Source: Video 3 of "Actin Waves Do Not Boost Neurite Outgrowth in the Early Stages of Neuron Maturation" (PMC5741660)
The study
The authors film cultured hippocampal neurons from newborn (P2-P3) Wistar rats, 1-2 days in vitro, to study actin waves (growth cone-like, actin-rich structures on the neurite shaft), growth cones at neurite tips, and neurite length.

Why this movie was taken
It is one of the control recordings comparing coating substrates. According to the caption, the neurons are on poly-L-ornithine; no drug is mentioned. They express mCherry-LifeAct, which labels filamentous actin (shown in grey; brighter means more label). Single panel, widefield epifluorescence, 37°C. The caption says one image every 10 s, but the printed clock (00:00:00 to 04:41:10) and about 283 distinct frames suggest roughly one shown per minute. Scale bar 20 µm. The paper does not identify the bright specks in the background.

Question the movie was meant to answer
On this substrate, how do actin-rich structures along the neurites and the neurite tips behave over several hours?

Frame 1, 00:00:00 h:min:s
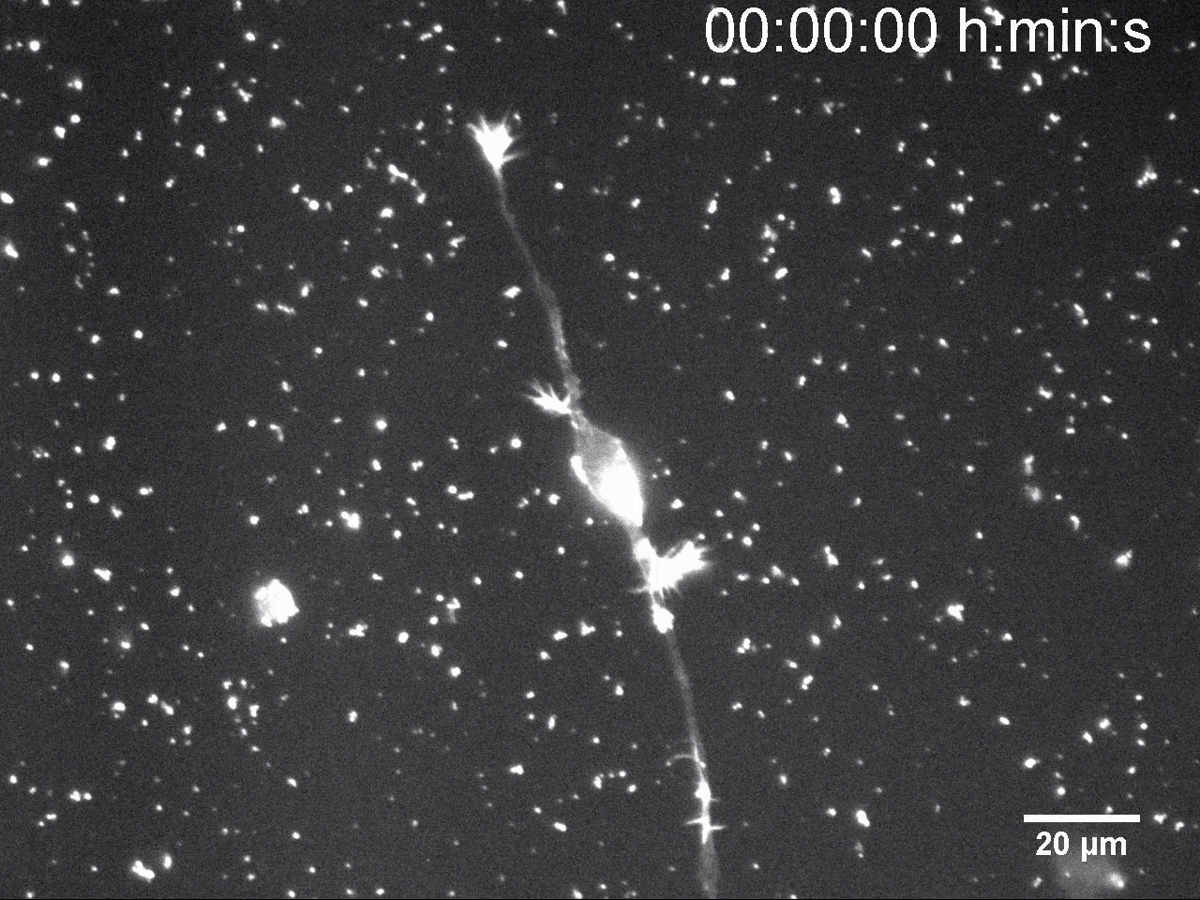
This young hippocampal neuron is still building its first processes, and its actin is concentrated in a few protrusive sites rather than spread evenly. Two neurites leave opposite poles of the spindle-shaped soma. One ends about 50 µm away in a compact growth cone bristling with filopodia, while the other runs out of the field, so its tip cannot be followed here.

In growth cones generally, filaments assemble at the leading edge and flow rearward; adhesion to the substrate lets that turnover pull the tip forward, while microtubules support the shaft and carry supplies. Actin waves are known from other work as similar structures that arise near the soma and travel outward at a few micrometres per minute, often followed by a burst of tip growth.

LifeAct marks candidates already: a large filopodia-bearing fan just beyond the soma on the longer neurite, with a dense patch ahead of it, and smaller spiky patches farther out. A smaller fan sits at the base of the opposite neurite. These could be waves or short side branches; only movement will tell. The soma's glare partly reflects its thickness in widefield. The recording will test whether these sites travel, and whether the visible tip advances or retracts on poly-L-ornithine.

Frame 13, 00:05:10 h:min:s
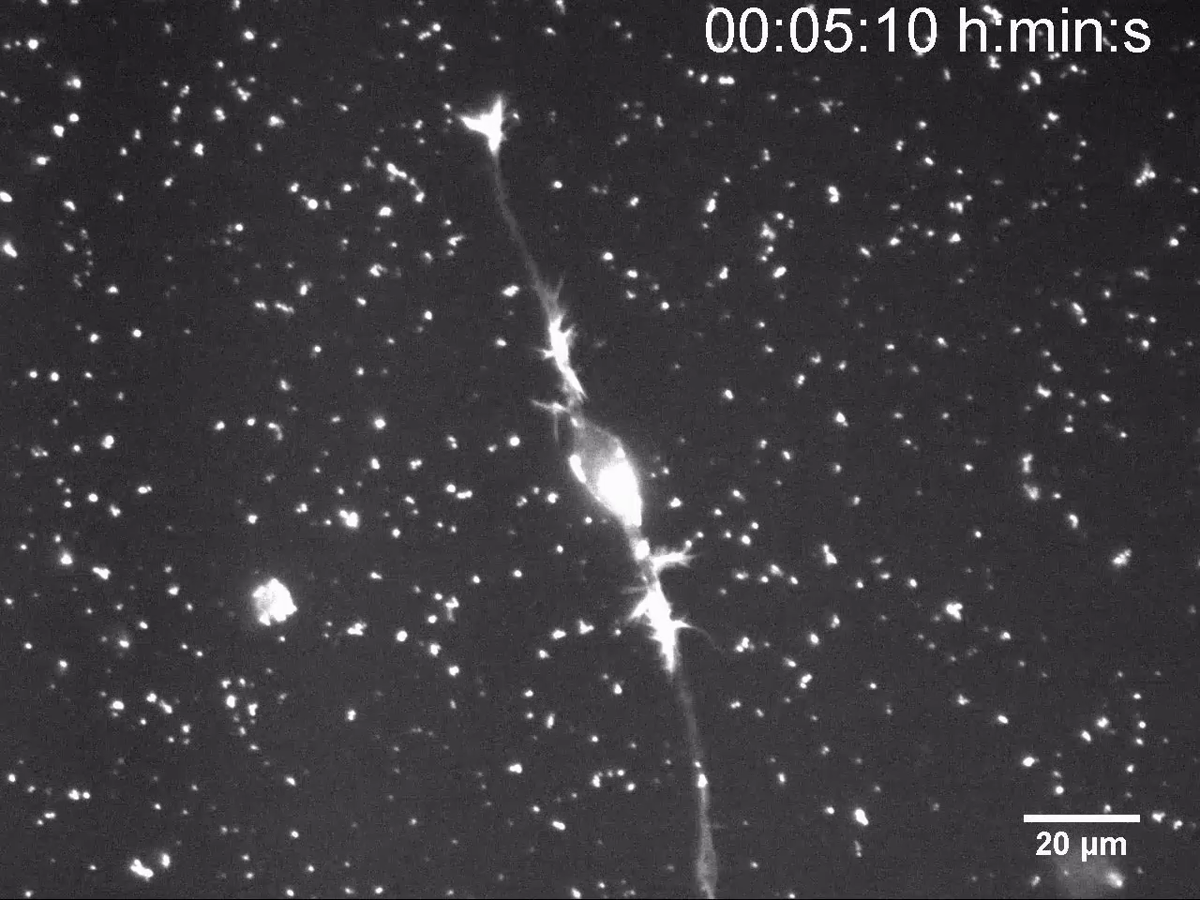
The neuron is sending actin-rich structures away from the soma along both neurites, which supports actin waves rather than fixed side branches. On the longer neurite, the large fan withdraws most of its sideways spread and flows over the dense patch ahead; the front of the combined mass gains about 7 µm, leaving a thin side protrusion behind. On the opposite neurite, a new LifeAct-rich swelling appears within about a minute, sprouts filopodia and lengthens, its front advancing about 2-3 µm/min. The fan at that neurite's base stays put and shrinks to a thin spike, so it behaves like a side protrusion.

Travel probably reflects filament assembly at the front and disassembly behind, with adhesion giving traction; the label alone cannot show this. The thinning fans may release actin for reuse elsewhere.

The visible growth cone advances about 3 µm early, then mostly reshapes. Because the new wave is still far behind, it cannot explain that gain. The distal patches on the longer neurite lose most of their spikes.

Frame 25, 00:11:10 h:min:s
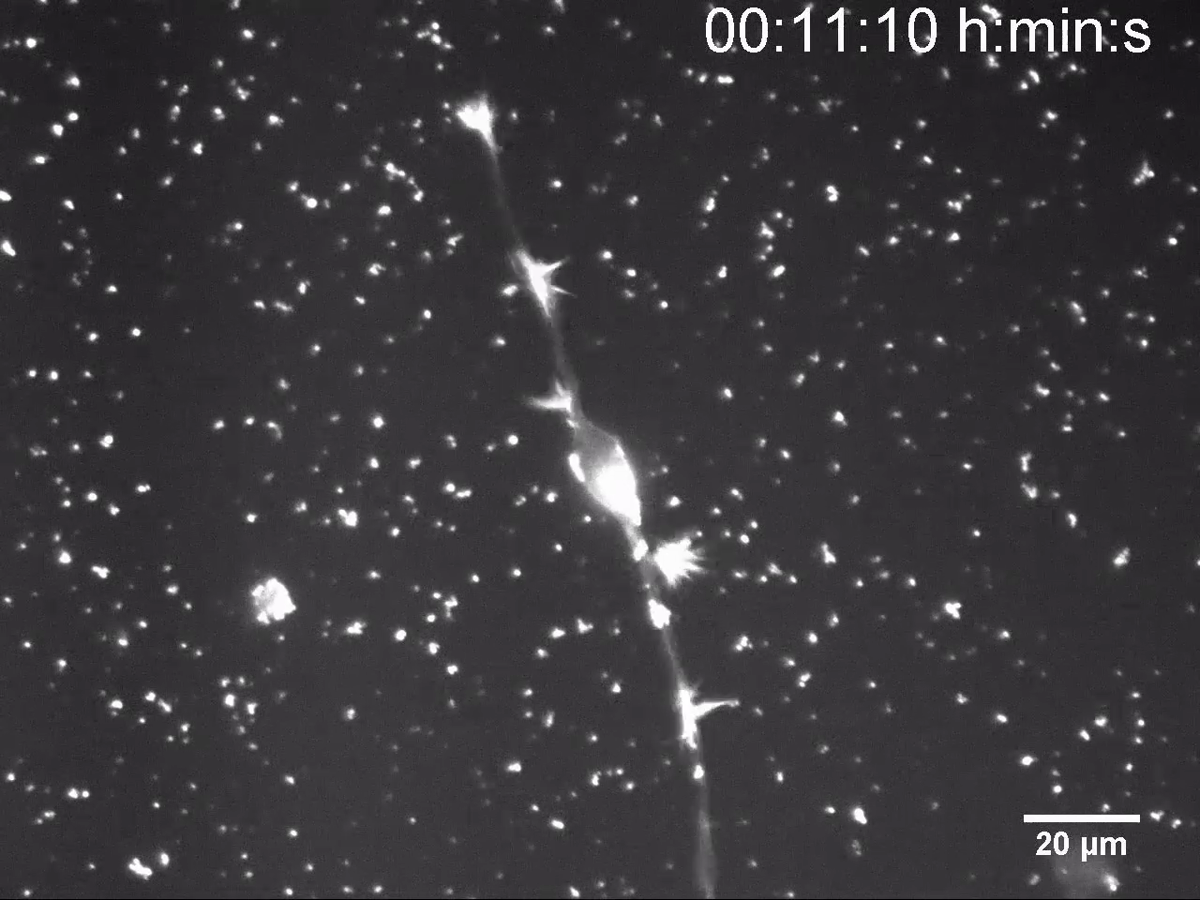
The neuron is carrying both actin structures steadily outward, which strengthens the case that they are waves. On the opposite neurite, the LifeAct-rich mass moves about 13 µm in six minutes (just over 2 µm/min). On the longer neurite, the centre of the mass moves about 16 µm (roughly 2.5-3 µm/min), and it shortens from a long spiky stretch to a compact patch with one long side filopodium. The shaft dims behind both, as expected if filaments are lost at the rear as new ones form ahead. The dense patch stays behind on the longer neurite, so the wave passed over it rather than carrying it along.

The thin side protrusion near the soma there alternates between narrow and spread, then ends as a broad, filopodia-rich fan on the same base. It behaves like a small side branch with its own growth cone, so the original fan may have belonged partly to this branch instead of merging wholly into the wave.

The visible growth cone reshapes with little net advance. The wave is still about 30 µm behind it, so its effect on the tip remains untested.

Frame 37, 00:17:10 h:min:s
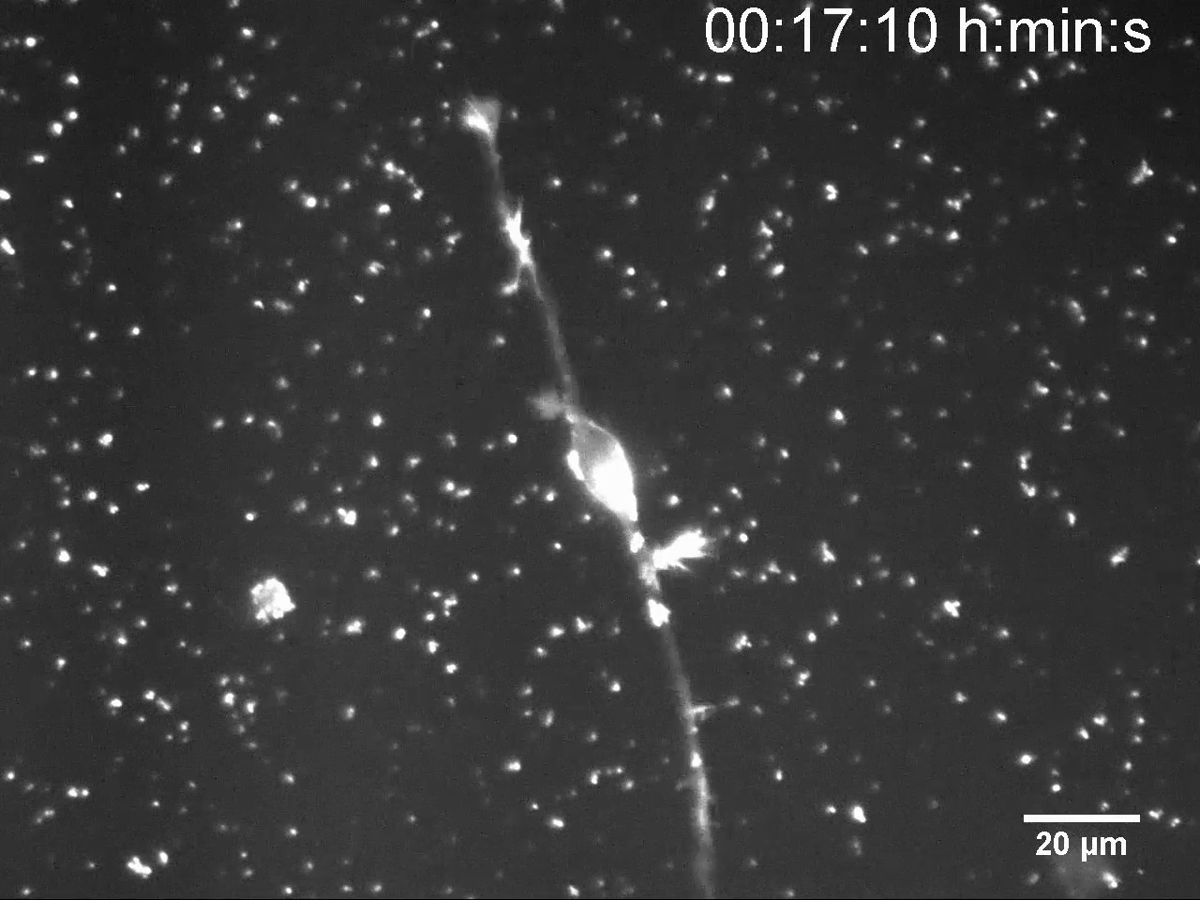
The two waves are now diverging: one stays compact while the other thins out. On the opposite neurite, the LifeAct-rich mass flares into a filopodia-rich fan, then streamlines along the shaft and moves about 9 µm outward (roughly 1.5 µm/min, slower than before), leaving a short side process behind. Its front is now about 15 µm from the growth cone, which only reshapes and finally spreads a thin veil, with no clear net advance. Any link between wave arrival and tip growth is still untested.

On the longer neurite, the wave breaks into a faint, elongated stretch whose centre lies about 13 µm farther out. Disassembly probably now outpaces assembly, though spreading along the shaft could also dim it. Its long side filopodium stays in place and thins, so it does not travel with the wave.

The branch near the soma narrows and lengthens by perhaps 2-3 µm on the same base. The protrusion at the opposite neurite's base alternates between spike and spread veil without travelling, again marking local actin turnover rather than a wave.

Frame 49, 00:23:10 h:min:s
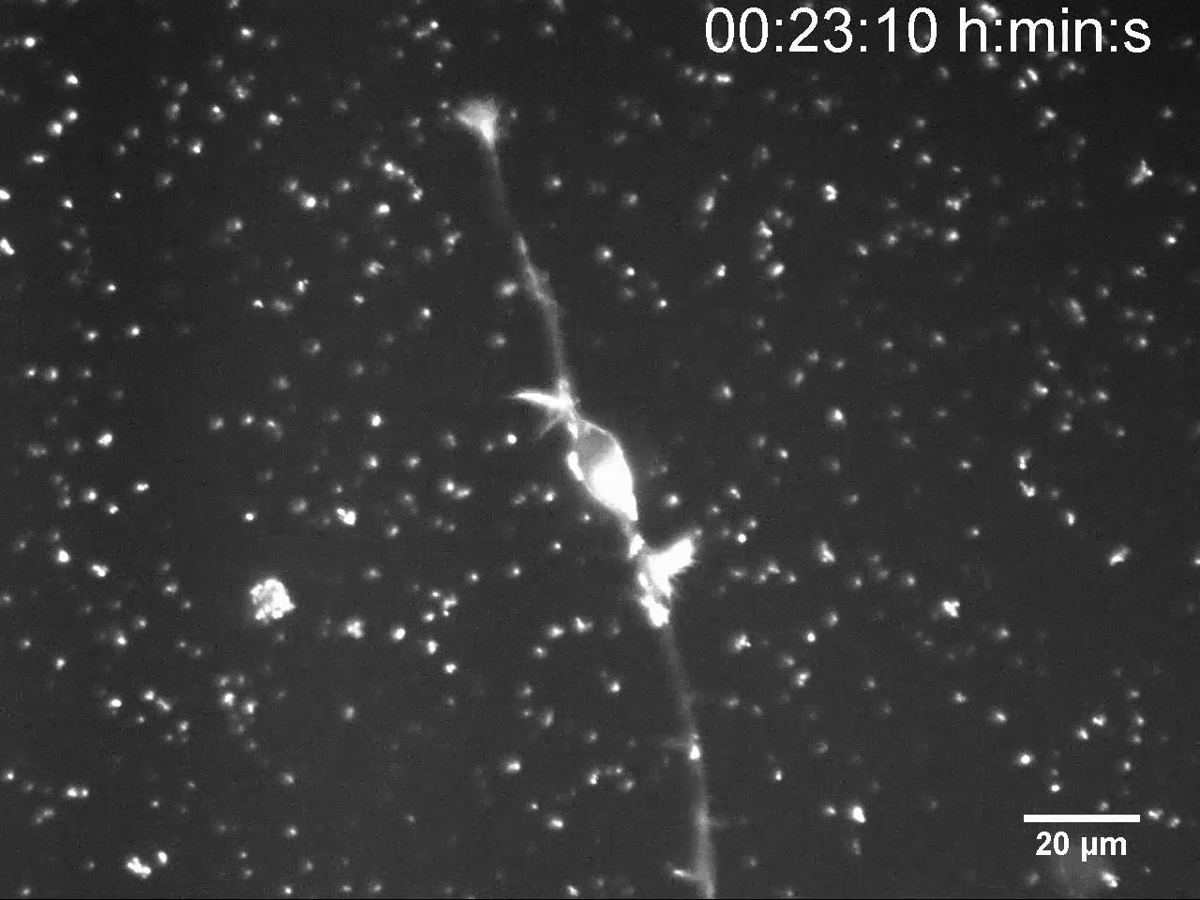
The wave on the opposite neurite dissolves while still travelling, short of the growth cone. It stays compact and moves outward at just over 1 µm/min until about 20 minutes, then dims within two minutes into a faint streak, its front about 15 µm behind the leading edge; by 22-23 minutes that stretch of shaft is smooth and pale. Disassembly has probably overtaken assembly, though a low-intensity remnant could have reached the tip unnoticed. The growth cone narrows and re-spreads its fan with no clear net advance, so this wave is not followed by a growth burst so far.

On the longer neurite, the faint outer stretch fades or leaves the field, so its fate is unknown.

Near the soma, actin is building again. The side branch extends a few micrometres, then pulls back and broadens, while the shaft between its base and the dense patch ahead fills with LifeAct and sprouts filopodia. This may be a new wave forming, but it has not yet travelled. At the opposite neurite's base, the protrusion keeps cycling between veil and spike, ending as a brighter spike.

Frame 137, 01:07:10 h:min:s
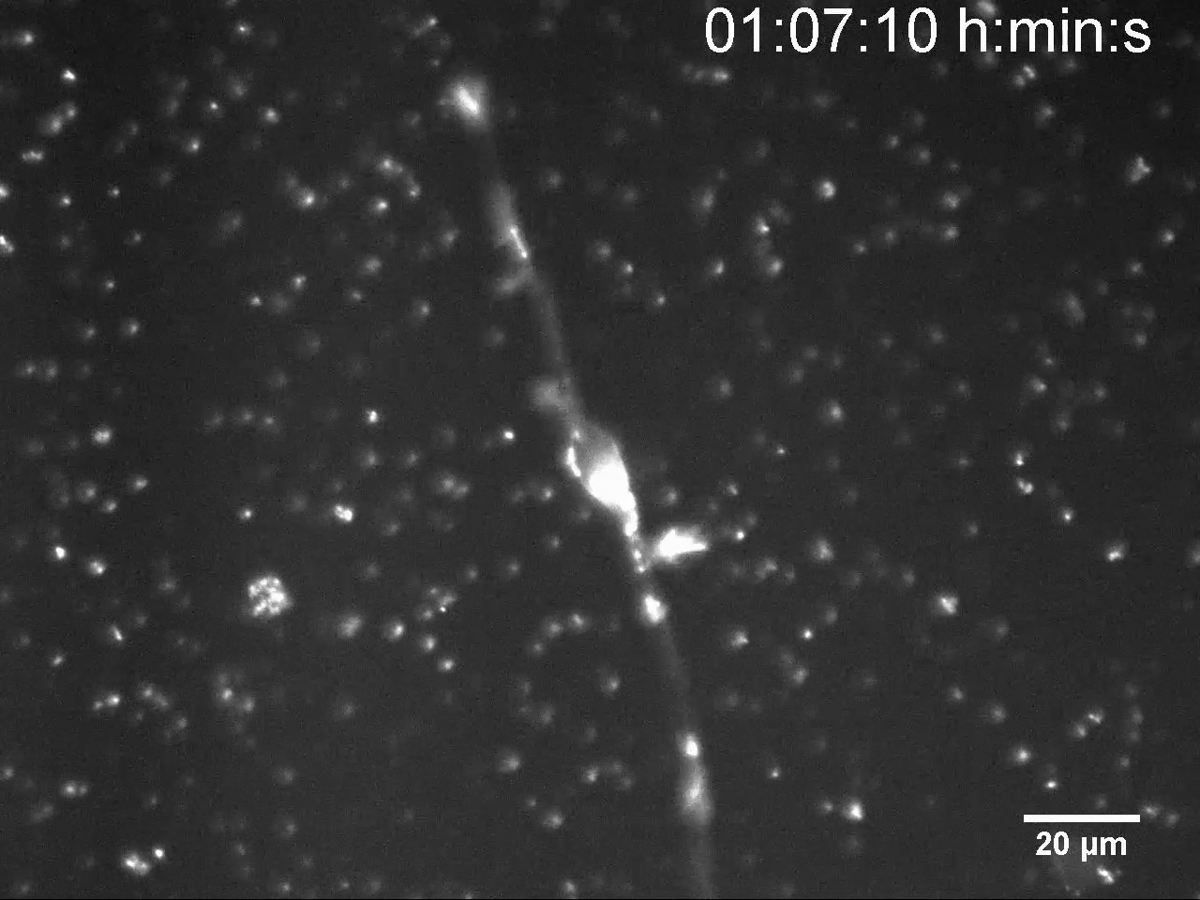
The neuron is sending repeated actin waves down both neurites, and one now reaches the visible growth cone. On that neurite, actin fills the shaft near the soma by about 27 minutes and becomes a LifeAct-rich wave that merges with the tip by about 46-49 minutes. The tip had slipped back about 3 µm since 33 minutes; after the merger it brightens and advances roughly 6-7 µm by about 60 minutes, then slows. This fits delivery of actin and other material for tip growth, but one event cannot prove cause. Another wave follows from near the soma, its front now about 15 µm behind the cone's leading edge.

On the longer neurite, the actin that had been building near the soma flares into a star at 26 minutes and leaves as a wave, covering about 20 µm by 40 minutes before it fades far along the shaft. The region refills, flares again at 49 minutes and releases a second wave that travels about 30 µm in 15 minutes (2 µm/min). The dense patch and side branch stay behind both times. The branch dims as each wave leaves and later brightens, suggesting its own actin turnover, though focus softens from about 30 minutes and makes brightness less certain.

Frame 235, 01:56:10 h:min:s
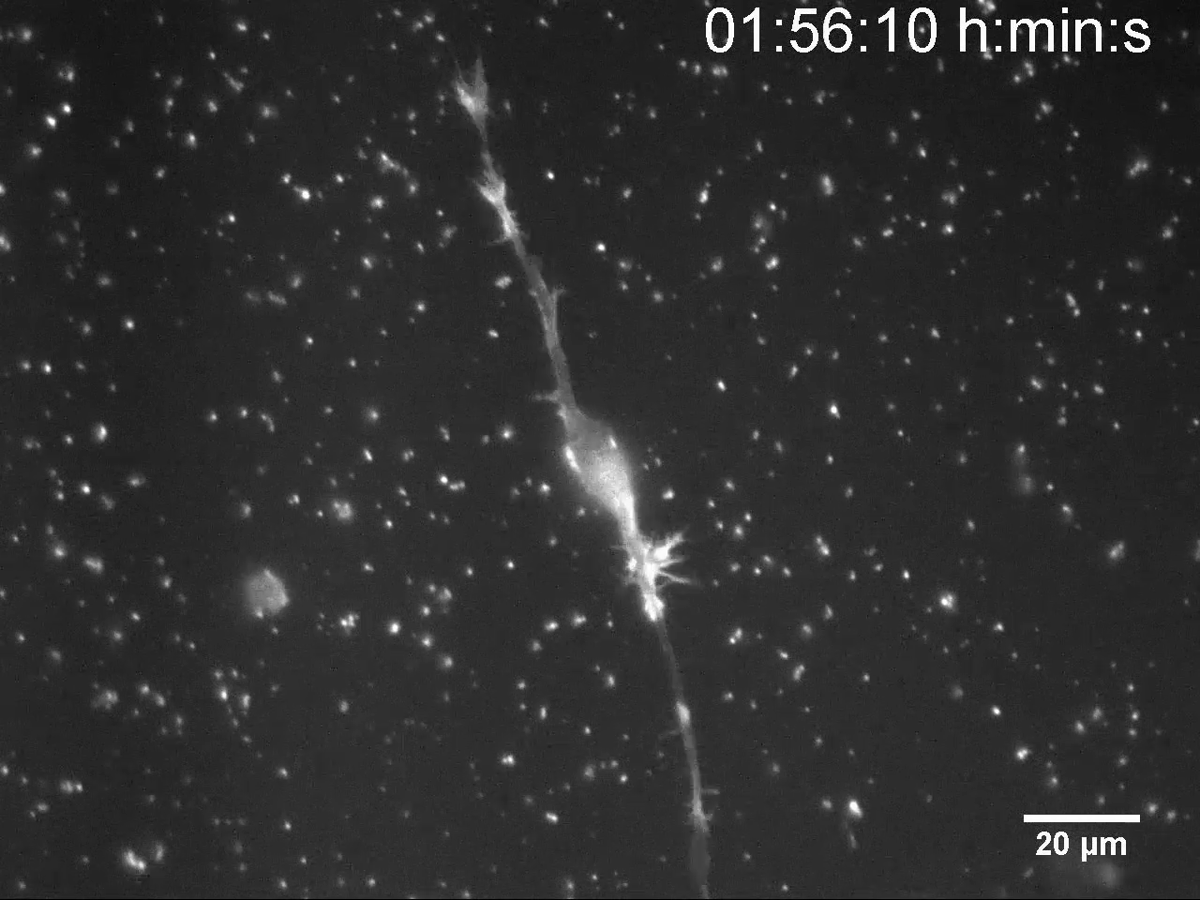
The neuron keeps launching waves from both neurite bases, yet the visible tip shows no lasting gain since 67 minutes, apart from fine filopodia extending ahead. The wave that was nearing that tip pales and disappears by about 76 minutes, short of the cone. Its successor, launched near 72 minutes, merges with the cone by about 98-101 minutes. The tip, which had just slipped back about 3 µm, splays into a filopodial star, advances about 3-4 µm by 110 minutes, then slips back slightly. Wave arrival may give a temporary push that adhesion and microtubules fail to secure, which would explain the missing net gain.

A new wave starts at this neurite's base near 95 minutes as the side protrusion there collapses from fan to thread. It travels outward at about 1.3-1.5 µm/min and its front is now roughly 13-15 µm behind the cone's leading part. On the longer neurite, one wave leaves near 77 minutes and thins along the shaft by about 92 minutes; another leaves near 98 minutes at about 1.4 µm/min and shrinks to a faint spiky patch farther out. Both side protrusions thin at launch and later re-spread, suggesting they share an actin pool with the waves.

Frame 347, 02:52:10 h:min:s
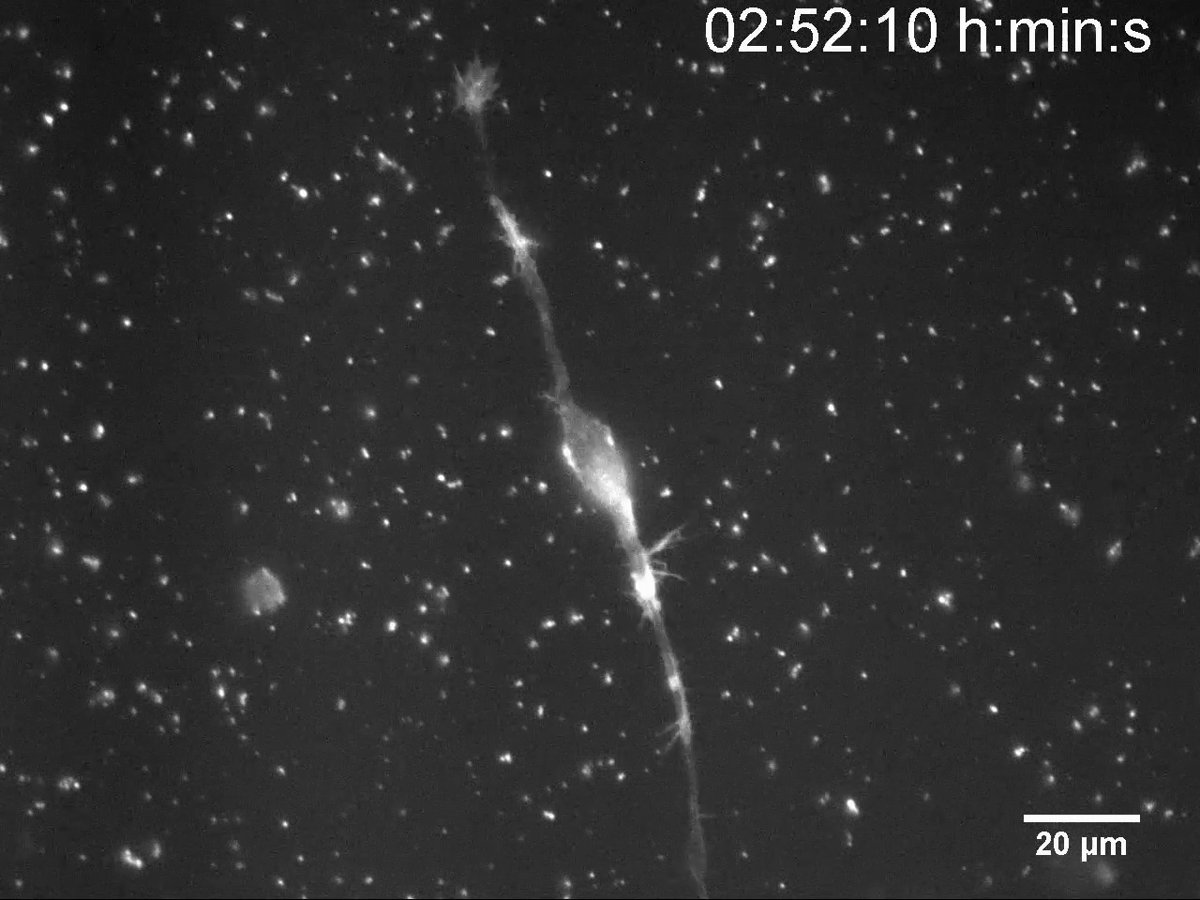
The neuron is still sending actin waves down both neurites, and another reaches the visible growth cone, which nevertheless has gained no lasting length since 116 minutes. The wave then nearing the cone fades just short of it at about 120 minutes, and actin that next builds near the base stalls and disperses by about 135. The tip still extends about 4 µm by 144 minutes, without a visible arrival, and loses that. A further wave leaves the base near 133 minutes at about 1.5 µm/min, stretches from 151, and its front joins the cone at about 157-159 while the rear fragment fades. The tip, then at its low point, re-extends 3-4 µm by about 166 and slips back again.

A fresh wave fills this neurite's base from about 156 minutes, pauses as a spiky patch until 163, then moves outward at nearly 2 µm/min; its front is now 15-20 µm behind the cone. The basal side protrusion shrinks as the wave leaves, consistent with a shared actin pool. The shaft looks broader behind the wave than ahead; in other work, waves temporarily widen neurites, probably easing microtubule-based transport [PMC4805541].

On the longer neurite, a wave leaves near 119 minutes and fades by about 135. A later filopodia-rich stretch compacts and creeps only about 10 µm in 24 minutes, so assembly there barely becomes travel.

